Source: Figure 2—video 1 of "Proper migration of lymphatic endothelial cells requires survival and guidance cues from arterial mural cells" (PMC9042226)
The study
The authors film lymphatic endothelial cells (LECs) in the trunk of living, anaesthetised zebrafish embryos and test whether mural cells, which sit on the arterial intersegmental vessels, play any part in LEC migration. One test is to destroy single mural cells with a two-photon laser.

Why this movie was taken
It is the control for that test. At 57 hours post fertilization, just after LECs had left the horizontal myoseptum, the laser was aimed at tissue adjacent to the mural cells rather than at a mural cell. Embryos are TgBAC(pdgfrb:GAL4FF);(UAS:GFP);Tg(-5.2lyve1b:DsRed2). Green is GFP in pdgfrb-expressing cells, including mural cells; grey is DsRed2 in LECs (lyve1b also labels veins). One cropped panel of confocal stack images. The matching figure covers 0 to 4.96 h after ablation; no clock or scale bar is visible in the frames shown.

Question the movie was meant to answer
What do the LECs do, in position and shape, over the hours after a control laser hit that spares the mural cells?

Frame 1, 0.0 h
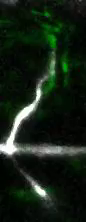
Lymphatic endothelial cells (LECs) are spreading through the trunk, and the question is whether arterial mural cells help guide them. In zebrafish, LEC precursors sprout from the cardinal vein, gather at the horizontal myoseptum, and from about 60 h migrate dorsally and ventrally to build the trunk lymphatics (PMC10900589), mostly along arterial intersegmental vessels. Vegfc and Cxcl12 are known cues for this migration. Mural cells wrap those arteries, so they could supply signals or a physical track. Here the laser hits neighbouring tissue instead, testing whether injury, heat and imaging alone disturb the LECs.

The LECs have already left the myoseptum. DsRed2 marks a strand along it, from which one long LEC process climbs, presumably dorsally, and bends into line with pdgfrb:GFP cells. A spindle-shaped GFP cell runs parallel to them across a dark gap. These are probably mural cells lining the two sides of one unlabelled artery, with the LEC on one flank, although pdgfrb also marks other mesenchymal cells. The upper LEC's dim, thin end overlaps the GFP signal, suggesting close association, but a projection cannot prove contact. On the opposite side, another LEC has a bright, thickened region, probably its cell body, a thin trailing link to the myoseptum and a faint leading extension. Both shapes fit active migration, but one frame cannot show movement, and no laser damage is identifiable.

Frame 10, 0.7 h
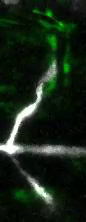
Both LECs stay active after the control hit, but they behave differently. The upper LEC draws back before it climbs: until about 0.6 h its thin tip along the pdgfrb:GFP cells shortens toward the myoseptum, giving up roughly an eighth of its height, while the part just behind becomes broader and brighter. By 0.7 h a faint new extension is already appearing ahead of the blunt end. This fits a leading process that partly retracts as cytoplasm moves forward behind it, probably through actin remodelling and actomyosin contraction. Because the tip is dim, some of it may instead have thinned or left the imaged depth. The end still overlaps the GFP cells, so the apparent association persists.

The lower LEC moves away from the myoseptum. Its compact bright region stretches into a larger spindle and its front advances, while a thin link remains behind and brightens, supporting active migration. The GFP cells beside the upper LEC keep their positions, shapes and brightness, as expected if the laser spared them. Without a pre-ablation frame, the upper tip's shortening could be normal probing or a brief response to injury.

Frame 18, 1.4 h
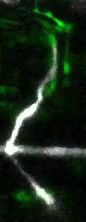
The upper LEC resumes climbing, so its earlier shortening was temporary. A slender process extends along the pdgfrb:GFP cells, reaches the lower edge of the next GFP-positive cell by about 1.1 h, then brightens and creeps a little way onto that cell by 1.4 h. This suggests that a thin, probably actin-driven protrusion explores first and cytoplasm follows. The route fits guidance along the artery and its mural cells, but the artery is unlabelled and the projection cannot show contact. The recovery argues against lasting damage from the control hit.

The lower LEC now gains little ground at its front. Its bright region becomes shorter and thicker as its rear draws forward, leaving a longer thin link; this fits contraction of the rear after the earlier stretch.

At the myoseptum, the LEC mass at the branch point loses its bright side arm and becomes rounder, perhaps by retracting that arm or preparing to divide; no division is visible. Farther along the strand, a DsRed2-bright stretch begins to shift away from the branch point, probably another LEC or its contents moving along the myoseptum. The nearby GFP cells persist. The GFP cell dorsal to the transverse GFP-positive cells brightens, its thin bridge thickens, and it sends up a fine process of its own from about 1.2 h.

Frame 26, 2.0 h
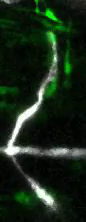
The upper LEC extends further along the pdgfrb:GFP cells, so the climb continues. Its DsRed2 front advances along the next GFP-positive cell without a clear stop: it overlies the cell's lower part by about 1.7 h and, faintly, nearly its far end by 2.0 h, when a brighter bead also appears in the process behind. This fits a thin protrusion probing ahead while cytoplasm follows. The LEC seems to track along the cell rather than detour around it, as expected if the artery and its mural cells form a route, though overlap in projection is not proof of contact. The thick stalk slims slightly, perhaps as material shifts forward.

The lower LEC gains little ground; its bright body lengthens modestly, suggesting another stretch more than net migration. The myoseptal mass flattens without dividing, weakening the suggestion that its rounding preceded mitosis, and the bright stretch of the strand continues to shift away from it. The GFP cells on the route persist. The GFP cell dorsal to the transverse cells draws its near end dorsally by about 1.7 h and rounds into a compact body that keeps its thin upward process, so pdgfrb cells here are themselves changing shape, although a change in depth could contribute.

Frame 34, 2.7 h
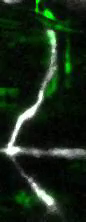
The upper LEC consolidates its hold along the uppermost GFP-positive cell rather than pushing far beyond it. The DsRed2 bead in its process creeps forward, a second bright patch appears at that cell's lower edge by about 2.4 h, and by 2.7 h strong DsRed2 overlaps the cell to its far end. This supports the earlier idea that a thin protrusion leads and cytoplasm then fills it. The process behind briefly broadens around 2.4 h and then narrows, perhaps as material moves through it. The front stops near the transverse GFP-positive cells, and whether they obstruct it is unknown.

The lower LEC makes little net progress, but its link to the myoseptum becomes fainter and more beaded, as if thinning under tension or emptying of cytoplasm. The myoseptal strand also dims beside the branch point and brightens farther along, suggesting redistribution within or between LECs. The GFP cells along the upper route persist, as intended for this control.

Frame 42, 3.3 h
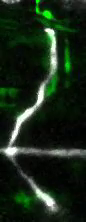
The upper LEC stops advancing but keeps filling its distal end, so the climb becomes a build-up of cell material near the front. By about 3.0 h its tip has broadened into a short sideways foot just beneath the transverse GFP-positive cells, and it holds that shape. This fits a front meeting a barrier or sampling a new direction; in other zebrafish work, dorsal LECs eventually turn to run lengthwise, but no turn is established here. Behind the tip, DsRed2 intensifies along the uppermost GFP cell, while the segment beside the lower GFP cell narrows to a dim neck by 3.3 h. Cytoplasm, possibly with the nucleus, is probably moving past this neck.

The lower LEC's front edges forward slightly. Its link becomes smoother and more continuous, which weakens the earlier suggestion that it was emptying. DsRed2 also evens out along the myoseptal strand. The GFP cells along the route persist, and both LECs remain active.

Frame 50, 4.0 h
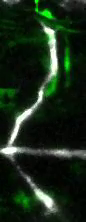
The upper LEC resumes its climb after the pause. A faint process grows from the side foot at its tip from about 3.7 h, and by 4.0 h it overlaps the transverse GFP-positive cells and reaches toward the next GFP-positive cell above. The foot therefore looks more like a site of probing than an established turn. Whether the transverse cells are a barrier stays open, because so thin a process could pass at another depth and the bulk of the LEC has not followed it.

Cell material follows behind. The thick segment below the neck shrinks to a small bead, the neck brightens between about 3.5 and 3.8 h, then dims again as the part along the upper GFP cell becomes strongly DsRed2-bright. This sequence supports cytoplasm moving through the neck, probably driven by rear contraction; a nucleus cannot be identified.

The lower LEC holds its front while its link becomes beaded again. The myoseptal mass lengthens along the strand. The lower GFP cell on the route and the spindle cell opposite persist with no loss of GFP. The upper GFP cell is now largely covered by bright DsRed2, with only a rim of GFP still visible, so migration continues with these cells apparently spared.

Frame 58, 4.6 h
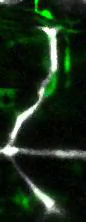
The upper LEC abandons its brief push upward and spreads sideways instead. The faint process pointing toward the next GFP-positive cell shortens to a stub by about 4.2 h and is gone by 4.3 h. DsRed2 then evens out along the uppermost GFP cell of the route, and from about 4.3 h a new process grows from the tip along the transverse GFP-positive cells. By 4.6 h the end is a T, with a longer arm on one side and a short spike on the other. The transverse cells may therefore limit or redirect the front, and a lengthwise turn is plausible: dorsal LECs are known to form a longitudinal lymphatic vessel (PMC8205915). The two-sided shape fits competing actin-driven protrusions testing directions, with neither established yet.

The dim neck persists and the bead below it fades slightly, so the front remains connected to a thick stalk.

The lower LEC stretches modestly, its link thinning smoothly while its faint front fans out, with little net gain. Along the myoseptum, the bright stretch of the strand lengthens away from the branch point. The lower GFP cell on the route and the spindle cell opposite persist, so LEC probing continues with them apparently spared. The upper GFP cell can no longer be judged beneath the saturated DsRed2.

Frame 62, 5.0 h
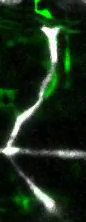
The upper LEC gathers its bulk toward the front, which holds its position beneath the transverse GFP-positive cells. The rear of its bright distal part draws forward, mostly by 4.8 h, while the thin end of the longer side arm is lost and the T fills into a broad wedge. This fits actomyosin contraction at the rear pushing cytoplasm into a spread front whose side arms have not become a committed turn. The bead below the neck blends into a smoother, dim tether beside the lower GFP cell. The bright front and thick stalk may be one stretched cell or two LECs joined end to end; DsRed2 cannot show the boundary.

The lower LEC's faint fan shrinks while its bright body changes little, suggesting retracted protrusions and no clear net advance.

The lower GFP cell on the route and the spindle cell opposite persist to the end and are brighter than at the start, which argues against damage to them. The fate of the upper route cell is hidden by the saturated DsRed2 over it. In this control, the upper LEC kept climbing and probing for five hours despite pauses and retractions, but showing that mural cells are needed requires the ablation comparison.

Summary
Lymphatic endothelial cells (LECs) build the zebrafish trunk lymphatics by migrating from the horizontal myoseptum, mostly along arterial intersegmental vessels. Mural cells on those arteries could provide signals or a track. In this control, the upper LEC climbed beside pdgfrb:GFP cells, probably mural cells on an unlabelled artery. Its thin tip partly shortened until about 0.6 h, then regrew by about 1.1 h and advanced along the uppermost GFP cell of the route, which DsRed2 overlapped to its far end by 2.7 h. The front paused beneath transverse GFP-positive cells at about 3.0 to 3.3 h, sent a brief process upward from about 3.7 to 4.2 h, and spread into a T by 4.6 h. By 5.0 h its bulk had gathered into a broad wedge, connected to the myoseptum by a dim tether and thick stalk. This fits thin, probably actin-driven protrusions leading, with cytoplasm and rear contraction following. The lower LEC made about half of its total advance in the first 0.7 h, then crept, stretched and shortened. A DsRed2-bright stretch on the myoseptal strand also moved away from the branch point, probably another LEC or its contents moving.

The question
After the control hit, the upper LEC keeps migrating along the GFP-positive route, changing from a thin-tipped process (0.0 h) to a filled one (2.7 h), then a probing front (4.0 h) and a bright wedge (5.0 h). Its front ends about a quarter farther from the myoseptum than it began. The lower LEC moves outward mainly early (0.0 to 0.7 h), then makes slow progress. The lower GFP cell on the route and the spindle cell opposite persist and brighten; the upper route cell is visible at first but is hidden under saturated DsRed2 from about 4.2 h.

The movie answers the descriptive question clearly for these LECs, but serves only partly as a control. It shows one embryo, without a pre-ablation frame, visible laser damage or scale. In the companion ablation movie a GFP cell fades soon after the hit and the dorsal LEC does not climb over a similar number of frames, but that LEC also starts at a different stage of its climb. One pair of movies cannot show that the laser had no effect, or that LECs need mural cells.

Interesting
1. The upper LEC stalls and spreads beneath the transverse GFP-positive cells (2.7 to 5.0 h). They could mark a barrier, or the level at which dorsal LECs turn to form the longitudinal vessel. The pause is clear, the cause uncertain. An arterial reporter, depth-resolved imaging and ablation of those cells would test this.

2. DsRed2 builds up beyond a narrow neck (3.3 to 5.0 h), as the segment below it thins. Over the movie the distal signal rises about fourfold, while the signal in the stalk and neck falls by only about a seventh, although the saturated stalk hides part of its loss. One cell may be squeezing its contents forward, or two LECs may be joined end to end. The build-up is clear; its source and the cell number are unknown. Nuclear and junction markers, or photoconversion of one cell, would decide.

3. The lower LEC advances early without an obvious GFP-positive track aligned with it, then slows. It may be less dependent on mural cells, or slow for lack of guidance. Confidence is low, because dim or out-of-depth cells could be missed. Deeper stacks with an arterial marker, and comparison of dorsal and ventral LEC speeds with and without mural cells, would test this.

